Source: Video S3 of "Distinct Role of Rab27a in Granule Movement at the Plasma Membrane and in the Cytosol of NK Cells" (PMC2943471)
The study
The authors image and automatically track lytic granules, the secretory lysosomes that carry cell-killing proteins, in live, unstimulated NK cells. They test how the cytoskeleton and the small GTPase Rab27a affect granule movement, both in the cytosol and near the plasma membrane.

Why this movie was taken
It shows the human NK line NKL, stably expressing GFP-FasL (green, labels lytic granules), treated with 10 µM latrunculin B, which depolymerizes actin (inhibitor pre-incubation was 30 min at 37°C). It is one 3D spinning disc confocal view inside a perspective grid; each grid unit is 1.0 µm. There are 20 time points about 1 s apart, each a stack of 40 z-steps of 0.2 µm. Coloured lines are software tracks of single granules, coloured by time (blue start to yellow end; bar at lower right). The printed clock reads zero in both the first and last frames supplied, so it may not be reliable. The untreated cell is in a separate movie.

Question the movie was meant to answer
How are granules distributed, and how do they move inside the cell, when actin filaments are disrupted?

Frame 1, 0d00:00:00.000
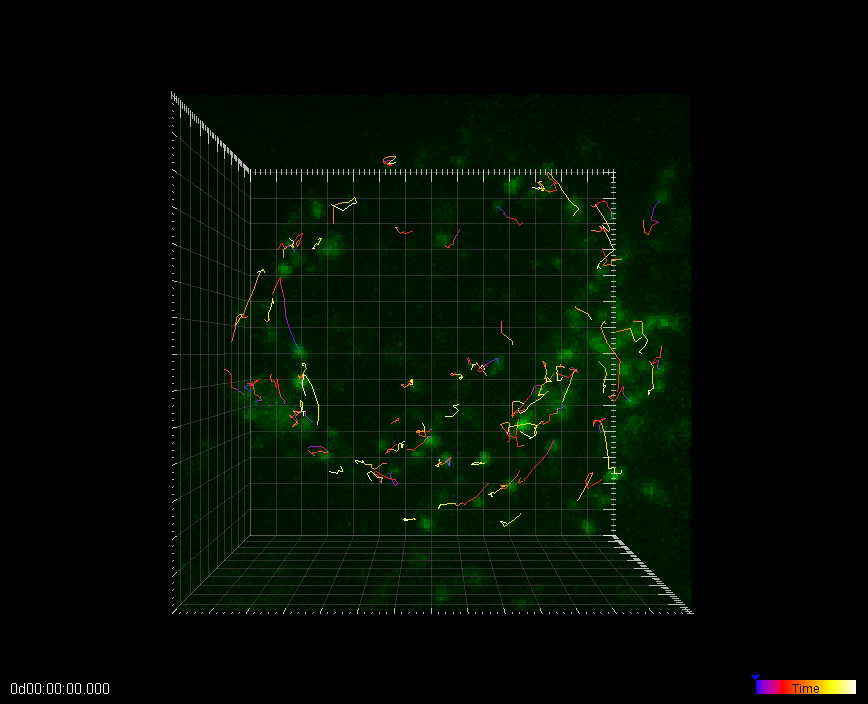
The NKL cell stores perforin, granzymes and FasL in lytic granules, secretory lysosomes marked here by GFP-FasL. In activated NK cells, dynein gathers granules along microtubules toward the centrosome; kinesin-1 can move them outward, though its role there is less settled (PMC9088006). Cortical actin can act as a barrier, a tether or a short-range track near the membrane, where Rab27a helps granules dock. Latrunculin B sequesters actin monomers so filaments disassemble, which tests whether granule transport needs F-actin. Actin and microtubules are unlabelled, so the granules must report the effect.

With no target engaged, the granules are dispersed rather than gathered at one secretory site. Discrete puncta curve around a large granule-poor region, probably the nucleus, and crowd into the cytoplasm on one flank, with a smaller group opposite.

The tracks, already drawn for the whole recording, show that granules remain mobile despite the drug. Some make directed runs of about 2–3 µm, often following the curved cytoplasm, which suggests motor transport on surviving microtubules. Others double back or jitter within about 1 µm, as expected from tethering, confinement or competing motors. Distances are read against the back grid, so perspective can make them up to about 30% too long for nearer granules. Sampling of a second or more in a crowd could also join different granules into one path. Whether actin loss changed speed or position requires the untreated cell.

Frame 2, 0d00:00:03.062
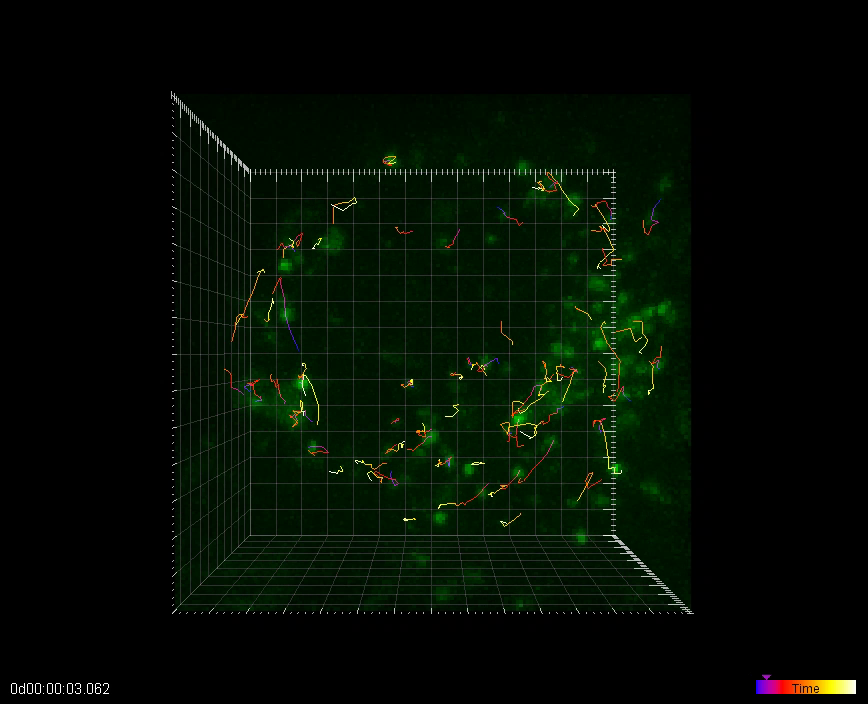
Granules still travel under latrunculin B, and this interval shows a single run directly. On the less crowded flank, one granule slides along the edge of the granule-poor region, following the early part of its track for about 1.5 µm in 3 s. That averages roughly 0.5 µm/s, nearly straight, which fits the kinesin and dynein speeds known from other cells and is hard to explain by diffusion of a large organelle. Microtubules probably carry it, but with no marked centrosome the motor cannot be named.

Nearby, a bright granule barely shifts, as does the brightest spot on the crowded flank, so mobile and nearly stationary granules coexist. Actin-independent tethers, crowding or opposed motors could hold the slow ones. Granules within the crowd rearrange too, but too densely to match individually.

The overall distribution holds: granules neither converge on one pole nor invade the probable nucleus.

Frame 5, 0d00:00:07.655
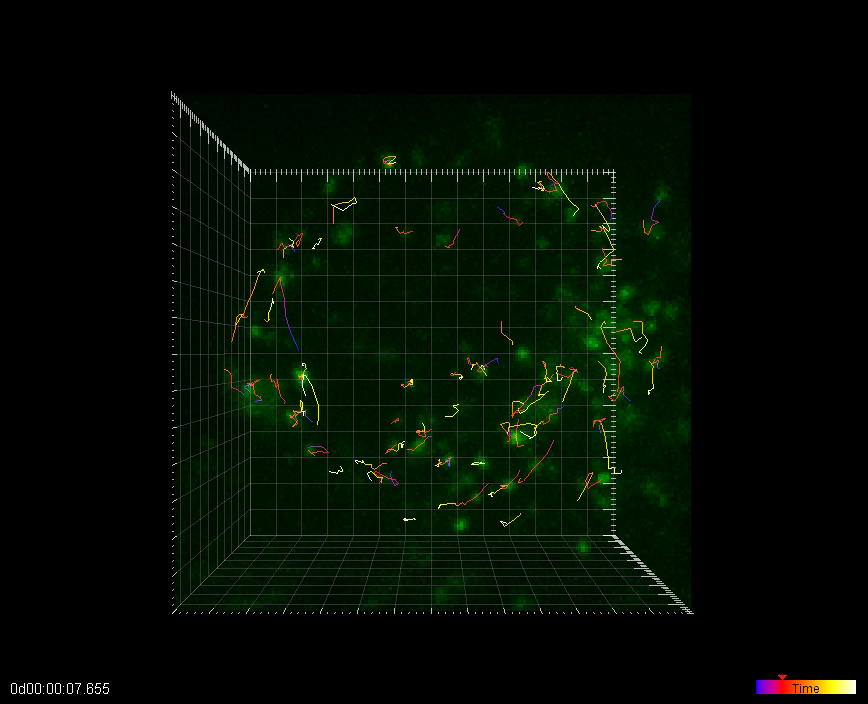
Without intact actin, granules still alternate between running and stopping, as expected when motors and tethers compete for the same organelle. On the less crowded flank, the granule followed earlier appears to run on for about another 1.5 µm in 3 s, then halts where its drawn track turns back. A microtubule end or crossing, or a switch to the opposing motor, could explain the stop.

On the crowded flank, one granule leaves its neighbours and moves inward. It barely shifts at first, then covers about 1 µm in the last 1.5 s. That burst suggests a motor engaging, though a neighbour could have been mistaken for it. In this projection it may pass above or below the probable nucleus.

The bright spot on that flank, nearly stationary before, shifts about 0.7 µm, so its hold is probably temporary. The bright granule opposite stays put, and the overall distribution persists.

Images come about 1.5 s apart, so stops and turns shorter than that would be missed.

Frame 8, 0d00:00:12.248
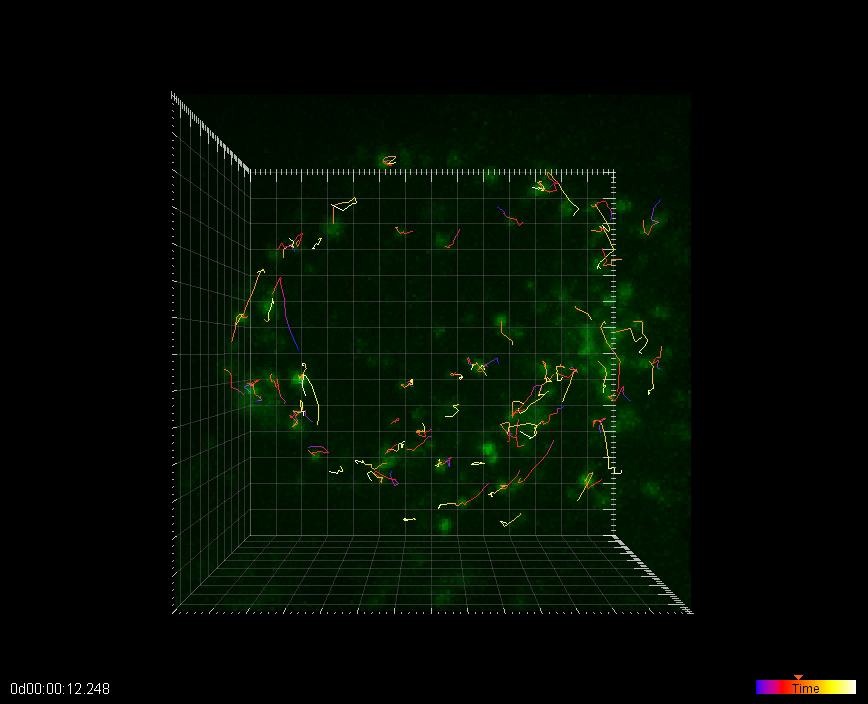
Granules are still switching between pausing and running under latrunculin B, so neither state seems to need intact actin filaments. The granule that left the crowded flank first hesitates, then runs about 1 µm and another 0.8 µm in successive 1.5 s steps. Curving farther over the granule-poor region, it averages 0.6–0.7 µm/s, again suggesting microtubule transport. This second burst strengthens the case for a motor, although the software track does not cover the whole path.

On the opposite flank, the granule that had halted lingers, then apparently backs up about 1 µm on a slightly more peripheral route. A switch to the opposing motor or to a crossing microtubule would explain this better than a permanent end-stop.

The brightest granule creeps below 0.5 µm per step, then appears to jump about 1 µm toward a neighbour. This fits release from a temporary hold, but the two granules could have been confused. The bright granule opposite remains held, and no convergence is visible.

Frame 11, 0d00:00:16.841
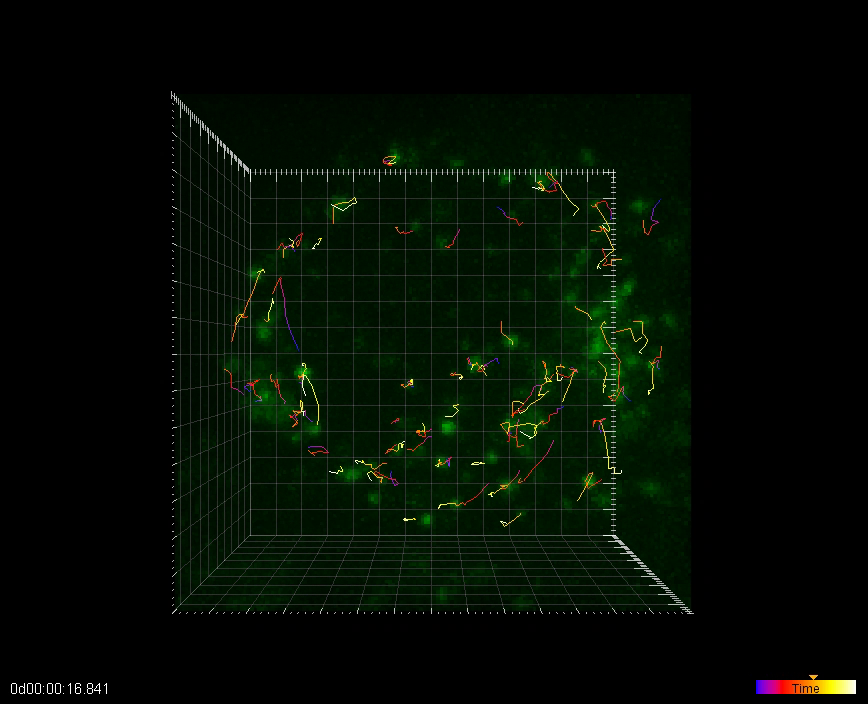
Lytic granules keep carrying out motor-like runs in both directions without intact actin. The brightest granule pulls away from the neighbour it had approached and covers about 2 µm in 3 s along a nearly straight path, then stops and slips back slightly. The neighbour stays put, so this is not the whole cell drifting. At about 0.7 µm/s, the run fits microtubule transport, and its stop probably reflects motor detachment, opposing motors or a new tether.

On the less crowded flank, the granule that had reversed continues backing up more slowly. A more peripheral neighbour runs steadily the opposite way, about 0.6 µm in each 1.5 s step, for roughly 1.8 µm in all. Three even steps along one path, at about 0.4 µm/s, fit a motor that stays engaged and are easier to trust than a single jump. Such nearby opposing traffic suggests both kinesin and dynein are active, or that microtubules there have mixed orientations.

The granule over the probable nucleus now advances only about 0.2 µm/s and bends back toward the granule-rich cytoplasm. The bright granule on the less crowded flank remains held, and the dispersed distribution persists.

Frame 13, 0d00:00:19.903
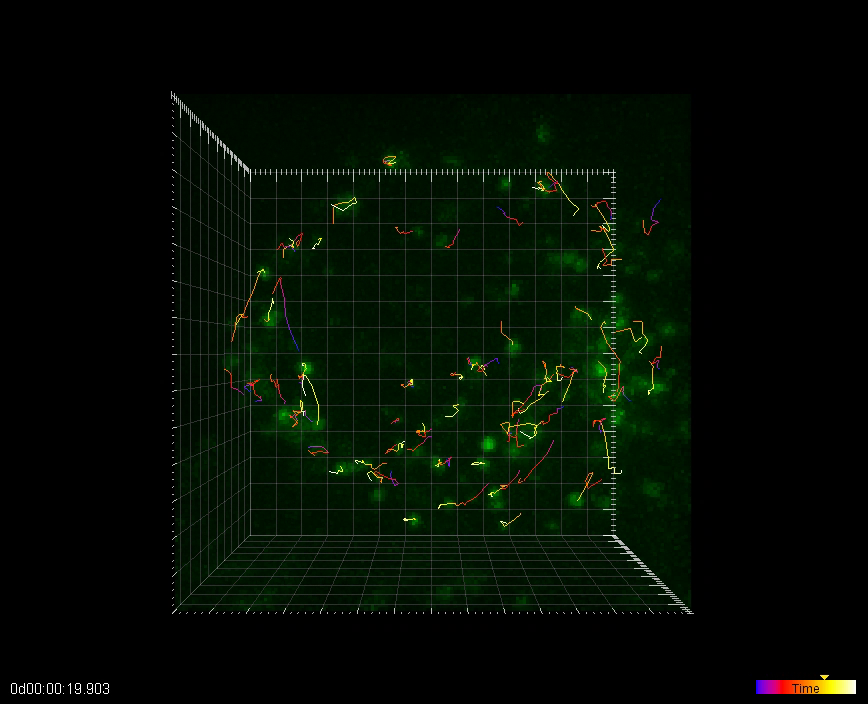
Without intact actin, granules still reverse direction between runs, as expected for cargo carrying opposing motors. The brightest granule apparently returns about 2 µm in 1.5 s toward the granule-rich cytoplasm it had left, then slips back 0.7 µm. Its old position empties, which supports a real reversal. At up to 1.4 µm/s, this is the fastest step so far, but another bright granule entering its place could mimic it.

Slower movement is easier to follow. Near the edge of the crowded flank, one granule keeps to its track for about 0.9 µm over 3 s, roughly 0.3 µm/s, perhaps transport against drag or with short pauses.

On the opposite flank, the granule that had been backing up seems to turn again and creeps about 0.6 µm, while its peripheral neighbour ends its run, advancing only about another 0.4 µm before it parks. The granule over the probable nucleus nearly stops, and the persistently bright one remains held. Such stops probably reflect actin-independent holds or balanced motors. The granules remain dispersed.

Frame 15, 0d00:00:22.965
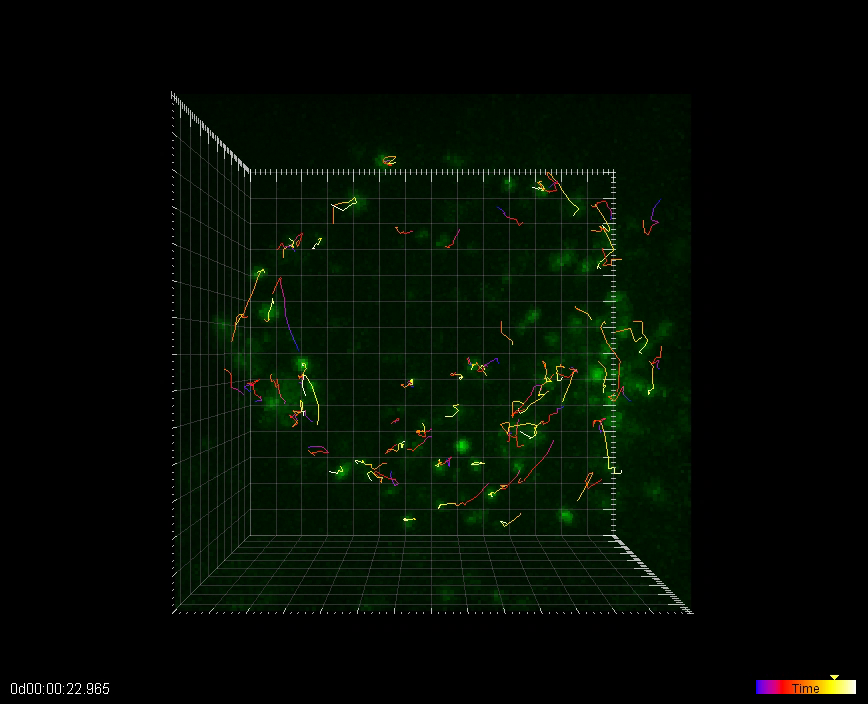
Lytic granules still pause and resume without intact actin, so stopping looks like a reversible state. The granule over the probable nucleus, nearly stationary before, apparently shifts about 0.4 µm and then roughly 1 µm in the next 1.5 s, travelling alongside the granule-rich flank rather than into it. About 0.7 µm/s suggests renewed motor pulling. A fainter granule appears nearer the flank in the same image, however, so the two could have been confused.

The brightest granule keeps moving away from that flank, 0.7 µm and then 0.3 µm, so its slip-back was probably the start of another slowing run. At the crowded flank's edge, a granule moves about 0.7 µm past the end of its drawn track, then parks.

On the opposite flank, one granule runs along its track toward the persistently held bright one, covering about 0.7 µm and then 0.8 µm in successive 1.5 s steps. At roughly 0.5 µm/s, this is motor-like. The two granules are still clearly separate when the interval ends, so the held one does not share the force moving its neighbour. The dispersed distribution persists.

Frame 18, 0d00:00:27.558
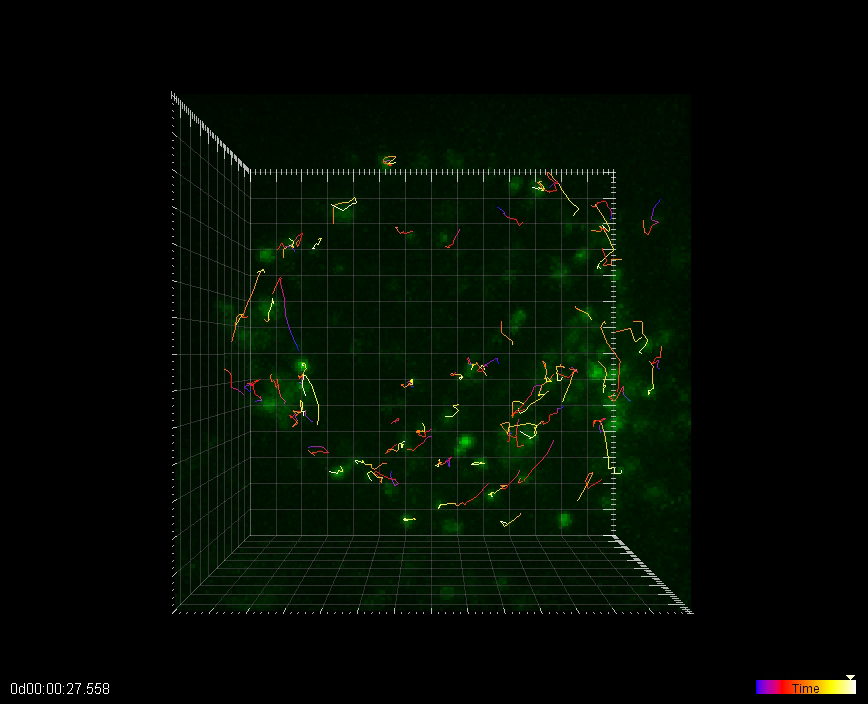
Most followed granules now creep or stay held, while a few neighbours still move independently, so losing intact actin neither freezes granules nor sets them all running. On the crowded flank, two adjacent granules separate. One moves about 0.5 µm and then pauses, while the other moves roughly 0.7 µm the opposite way before settling. Their opposite paths rule out drift of the whole cell and fit separate motor pulls, though steps this short could also be local jostling in viscous cytoplasm.

The brightest granule ends its slowing run and only jitters by about 0.2 µm per step, as if newly tethered or held by balanced motors. The granule over the probable nucleus drifts about 0.5 µm away from the crowded flank in two steps before stalling.

On the less crowded flank, the granule approaching the persistently bright one comes within about 0.6 µm and then cannot be told apart. By the end a dim granule stands about 0.8 µm away again. If it is the same one, the two met briefly without fusing, but another granule emerging from the crowd would look alike. Elsewhere on that flank, a granule passes the end of its drawn track by about 0.7 µm. The persistently bright granule stays held, and granules remain dispersed without convergence.

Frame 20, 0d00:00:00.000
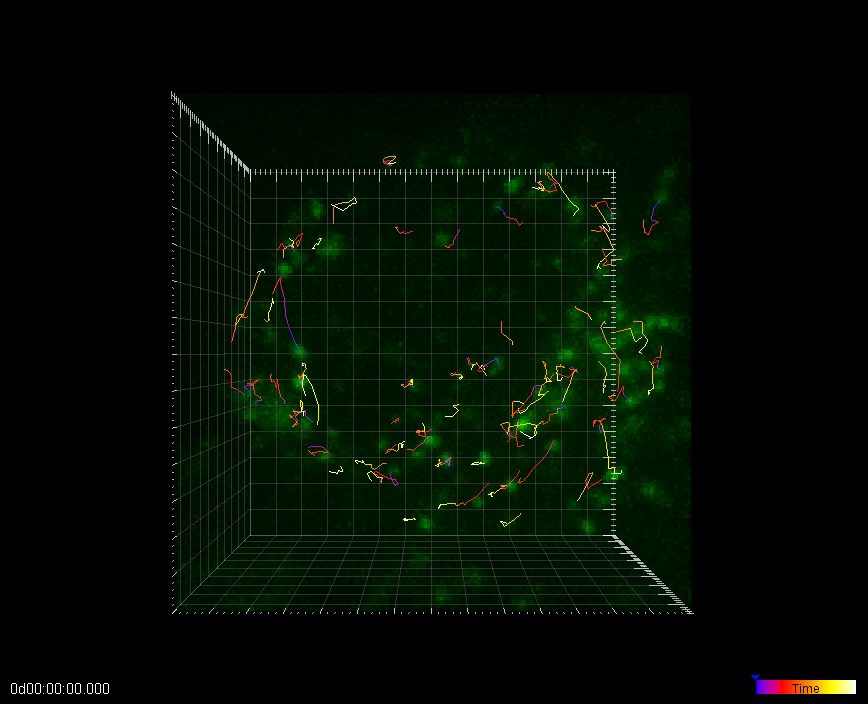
The granules do not jump back here. The recording ends at about 29 s and the clock and images return to the first time point, so this frame restores the starting arrangement.

In the last real step, the brightest granule shifts about 0.5 µm, so the hold I suggested was brief. The granule over the probable nucleus drifts about 0.3 µm. The persistently bright one opposite stays put while the dim granule beside it moves another 0.4 µm away, which favours a passing encounter over fusion.

Start against end, the brightest granule, if followed correctly, ends only about 2–2.5 µm from its origin despite runs and reversals adding up to far more. The held granule has crept about 0.6 µm. Motor-driven runs that alternate in direction would explain this weak net transport.

The population stays dispersed around the same granule-poor region, so bidirectional traffic, probably on microtubules, continues without intact actin. Whether actin normally slows or confines it needs the untreated cell, and drug efficacy is not visible here.

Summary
Lytic granules are secretory lysosomes, marked here by GFP-FasL, which motors carry along microtubules in other NK-cell work (PMC9088006). In this resting NKL cell under latrunculin B, granules stayed dispersed around a large granule-poor region, probably the nucleus, and were denser on one flank. Throughout the 29 s recording they ran, paused and reversed. By 3.1 s, one granule had slid about 1.5 µm along the probable nuclear edge. It had halted by 7.7 s and apparently backed up by 12.2 s. The brightest granule, slow at first, ran about 2 µm in 3 s before 16.8 s, apparently returned by 19.9 s, then slowed, while a peripheral granule ran steadily for about 1.8 µm between 12.2 and 16.8 s. A granule over the probable nucleus alternated between bursts and near-stops. Meanwhile, one bright granule on the sparser flank crept only about 0.6 µm overall, even as another ran up beside it. Nearly straight runs at roughly 0.4–0.7 µm/s suggest microtubule motors, while reversals and holds limited net displacement. The final zero-time frame repeats the start.

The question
The movie answers partly. Under latrunculin B, granules remain dispersed but uneven, crowding one flank, with no convergence on one pole (0, 7.7, 16.8 and 23.0 s). They move in short directed runs mixed with pauses, jitter and reversals. Runs appear at 0–3.1 s and before 16.8 s, the apparent reversal by 19.9 s, and the held granule in every sampled frame. The study's companion movies help. The granule pattern here is largely rearranged within a few seconds (image correlation about 0.55 after 1.5 s), much as in the untreated cell (about 0.6 after 2.2 s). In the nocodazole-treated cell it barely changes (about 0.94 after 1.5 s). This supports microtubule-dependent transport that does not need intact actin. A modest effect of actin on speed or confinement cannot be judged, because each condition is one cell and the movies differ in sampling and display. Filament loss is not shown, microtubules are unlabelled, perspective makes distances uncertain by up to a third, and images 1.5 s apart make crowded granules hard to match.

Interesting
1. One bright granule stays almost fixed while neighbours move. Another runs up to within about 0.6 µm, and a granule then moves off again without shifting it. It may be held by an actin-independent tether, organelle contact or balanced motors. I am fairly sure it is held, but not why. Faster imaging with microtubule and ER markers, then brief nocodazole treatment of the same cell, could separate these.

2. Granules apparently reverse, and neighbours move in opposite directions. One granule may carry both kinesin and dynein, or local microtubules may have mixed orientations. Opposing traffic is fairly certain; individual reversals are less so, because identities could be swapped. Photoactivating single granules, labelling microtubule plus ends and inhibiting each motor would test this.

3. Granules crowd one flank and keep that asymmetry for 29 s despite individual movement. A nearby centrosome or more cytoplasm there could explain it. In the untreated cell several tracks radiate from one granule-rich focus, as expected around a centrosome, but no such focus is obvious here. The asymmetry is clear, but its cause is a guess, and nuclear displacement or a neighbouring cell could mimic it. Centrosome, nuclear and membrane labels, with longer imaging of several treated and untreated cells, would test this.

